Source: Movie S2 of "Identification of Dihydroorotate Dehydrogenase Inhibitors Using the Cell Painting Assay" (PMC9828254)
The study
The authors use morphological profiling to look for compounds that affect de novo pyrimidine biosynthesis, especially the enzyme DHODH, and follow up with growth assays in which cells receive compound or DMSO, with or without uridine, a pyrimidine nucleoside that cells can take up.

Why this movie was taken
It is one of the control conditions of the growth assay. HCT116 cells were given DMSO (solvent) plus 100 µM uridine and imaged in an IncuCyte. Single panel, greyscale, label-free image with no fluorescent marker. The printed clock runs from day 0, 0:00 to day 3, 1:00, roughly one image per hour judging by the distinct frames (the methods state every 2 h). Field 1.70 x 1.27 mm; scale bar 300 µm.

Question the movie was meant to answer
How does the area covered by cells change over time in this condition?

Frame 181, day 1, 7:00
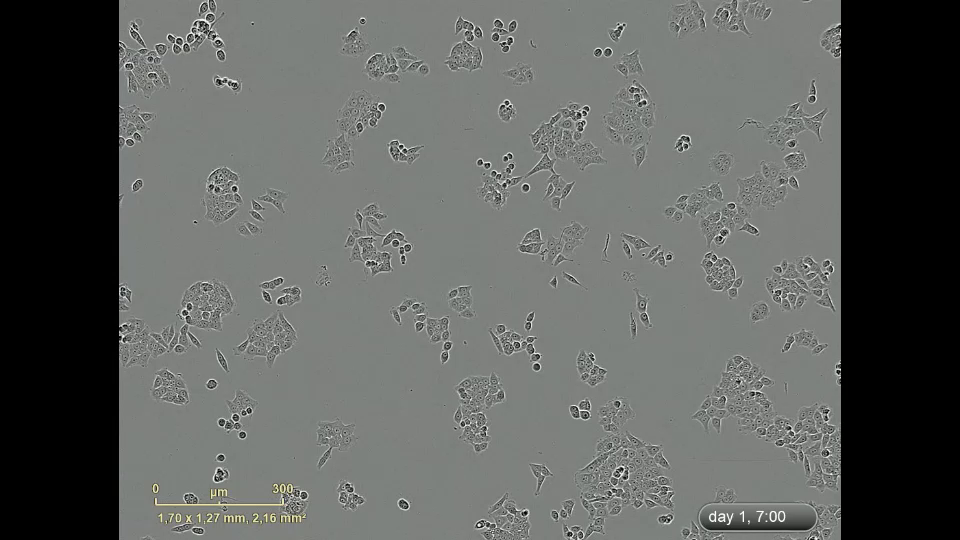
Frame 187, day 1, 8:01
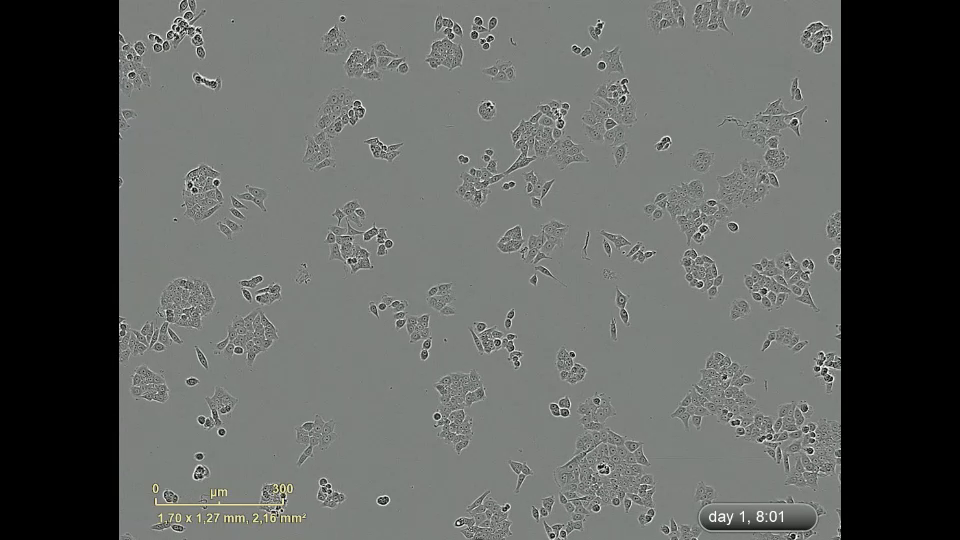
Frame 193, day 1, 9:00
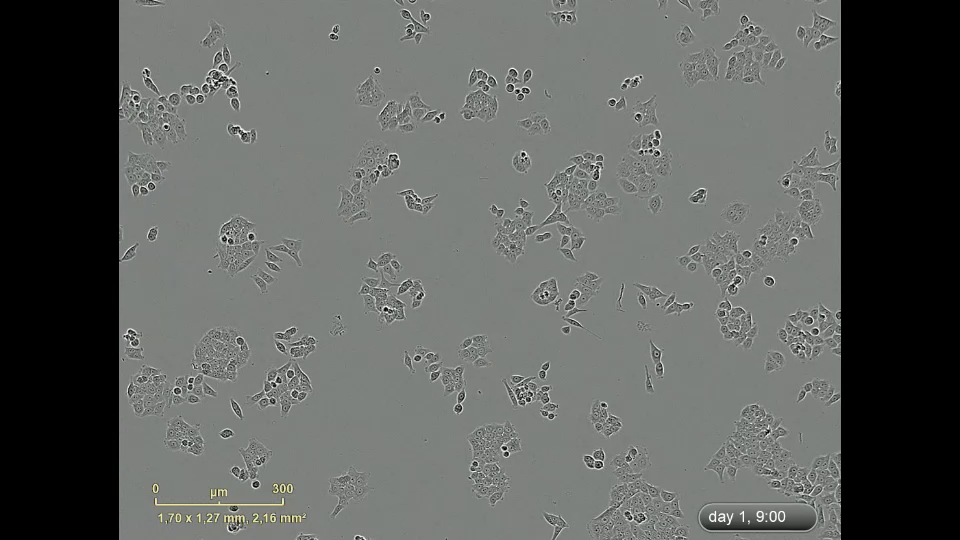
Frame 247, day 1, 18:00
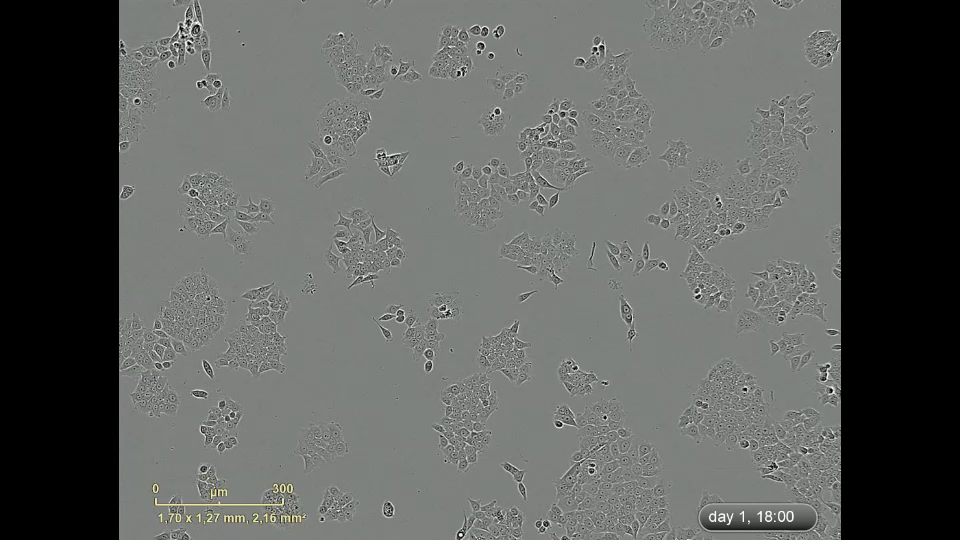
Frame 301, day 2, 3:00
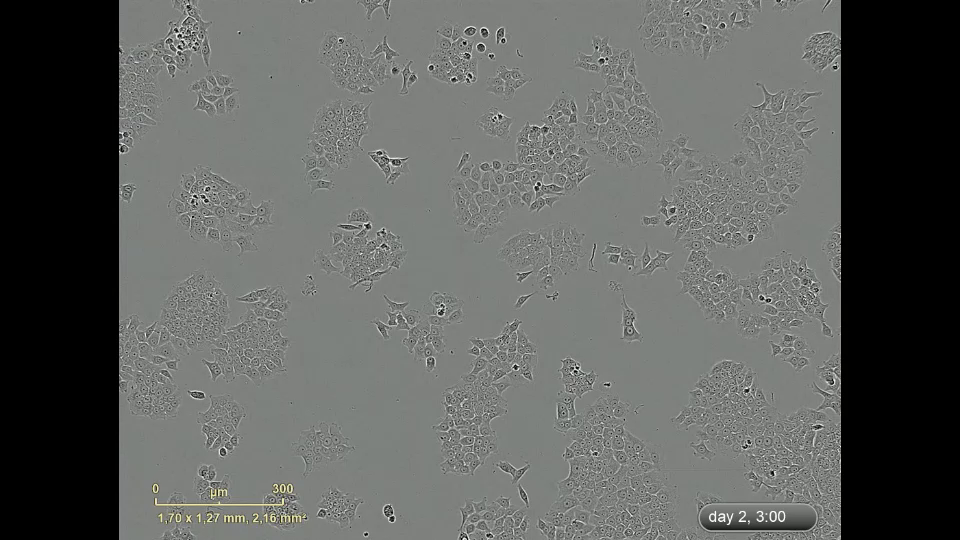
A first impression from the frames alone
Area keeps rising by spreading after division has already become scarce. Seen: between day 1, 9:00 and 18:00 covered area rises by roughly two fifths while compact round cells fall by nearly half. Up to day 2, 3:00 area still grows although isolated groups gain no cells. Inference: much of the late gain is larger footprint per cell, so arrest probably starts many hours before the confluence curve bends. A confluence readout would then date the effect of a cytostatic compound too late and underestimate its strength.

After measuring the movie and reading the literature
Covered area outpaces cell number as division fades
In one colon-cancer culture that stalls, the area covered by cells rose 1.56-fold from day 1, 8-9:00 to day 2, 3:00 while detected cells rose 1.37-fold, but cells were still dividing when this began, and undrugged-looking growing wells show a similar though usually smaller gap, so the claim that area hides an arrest that began many hours earlier is not borne out.

Two things first. The control does not separate arrest from ordinary growth: area outruns detected nuclei in 3 of 3 arrested wells but also in 3 of 3 growing wells. And division is not scarce when the claim begins. A nuclear reporter, DNA content or volume, which would decide the matter, is not available.

The well is not a DMSO + uridine control. It stalls near half coverage, whereas that control fills the field (Fig. S5A), and its layout matches the compound 7 row of Fig. S7.

The area part holds. Coverage rises from 29% at day 1, 9:00 to 39% at 18:00 and 46% at day 2, 3:00. The view shifts, but a window common to all frames still gives x1.56. Compact dark cells fall by 30%, then 56%.

Those compact cells are not a measure of mitosis; many persist for hours. Transient rounding events peak at 52 per 4 h at h32-35, then fall to 41, 24 and 13, while growing wells climb above 170. Of 12 events viewed from 101, about 8 are clear divisions. Persistent round cells mask events early.

Cells do spread. Detected nuclei rise x1.37 against x1.56 for area. Of four hand-counted groups, two gain no cells (8 and 7 cells) and two gain a few; area, measured in three, rises by about 24-62%, with clipped crops in two. I chose these groups, so they are not the field average. By the detector about 70% of the log area gain here is new cells. The unmatched share is 29, 49 and 16% in arrested wells and 25, 16 and 11% in growing wells, which overlap.

Timing: area growth runs 2.7, 3.7, 2.1, 1.7, 0.7%/h over h32-51, bending about 4 h after mitoses start to fall. This is clear in 1 of 3 arrested wells; s006 shows no lag. Nuclei and area flatten together near h50. 'Many hours before the curve bends' is not supported.

Cause is untested. The source paper plots confluence (Fig. 3), and the passages I found report no area per cell for this assay; Fig. 4 and S8-S13 were not opened. The nearest paper, PMC9359916, already shows cells growing without dividing when nucleotides run short and names pyrimidine inhibition; PMC3656927 already warns about size-sensitive proxies. What is left is a small, ordinary caveat about one well.

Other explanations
1. Mostly proportional growth by division. For: x1.37 nuclei, about 8 of 12 sampled events real divisions, near-proportional s006. Against: x1.56 area, 2 of 4 groups gaining no cells. About 25% that, once detector error is removed, it accounts for nearly all field-wide gain; the detector probably undercounts early, which would work against this rival.
2. Ordinary late flattening, not tied to arrest. For: 3 of 3 growing wells also show area outpacing detected nuclei. Against: compact dark cells persist in those wells; crowding hides nuclei there and inflates the apparent gap. About 35% that this explains most of the footprint part; it is not excluded.
3. Stage shift or mask artefact. Against: registered window and single groups agree. About 3%; the mask does include a rim of halo.
4. Fall in compact cells equals fall in mitosis. Rejected: events peak while compact cells are already falling. About 5%.

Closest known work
Nearest, opened: PMC9359916. Same: cells keep growing while nucleotide shortage or imbalance blocks proliferation; pyrimidine synthesis inhibition is named as robustly increasing cell size. Differs: Coulter volume after 4 days in other lines, no confluence timing.
Opened: PMC3656927. Same: enlarged arrested cells make proxy assays understate antiproliferative effect. Differs: ATP/MTS assays, other drugs.
Opened: PMC11870577. Same: proliferation lags metabolite loss; IncuCyte. Differs: nuclear RFP counts, aspartate/SDH.
Abstract only: PMC4506581. IncuCyte area alone does not separate motility from proliferation; differs in being wound closure.
Left as new: only the numbers for this well (area v nuclei, and the timing of mitotic decline); the idea is known.

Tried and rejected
Laplacian dark-spot count: follows texture, not cells. Plain compact-cell count as a mitosis measure: bodies persist for hours. Phase correlation failed, redone; some steps hit the 60-px search limit, though crops at the frames used align by eye. Counts after about h45 in growing wells: not used, crowding. Late events in s001 and s006 (33 and 56 per 4 h at h56-59) are not identified; they may be deaths or divisions, and if divisions they speak against a lasting arrest there. My first draft gave a 4-8 h lag and 'a third to most' of the gain as footprint; the per-well numbers do not support either and both are withdrawn.

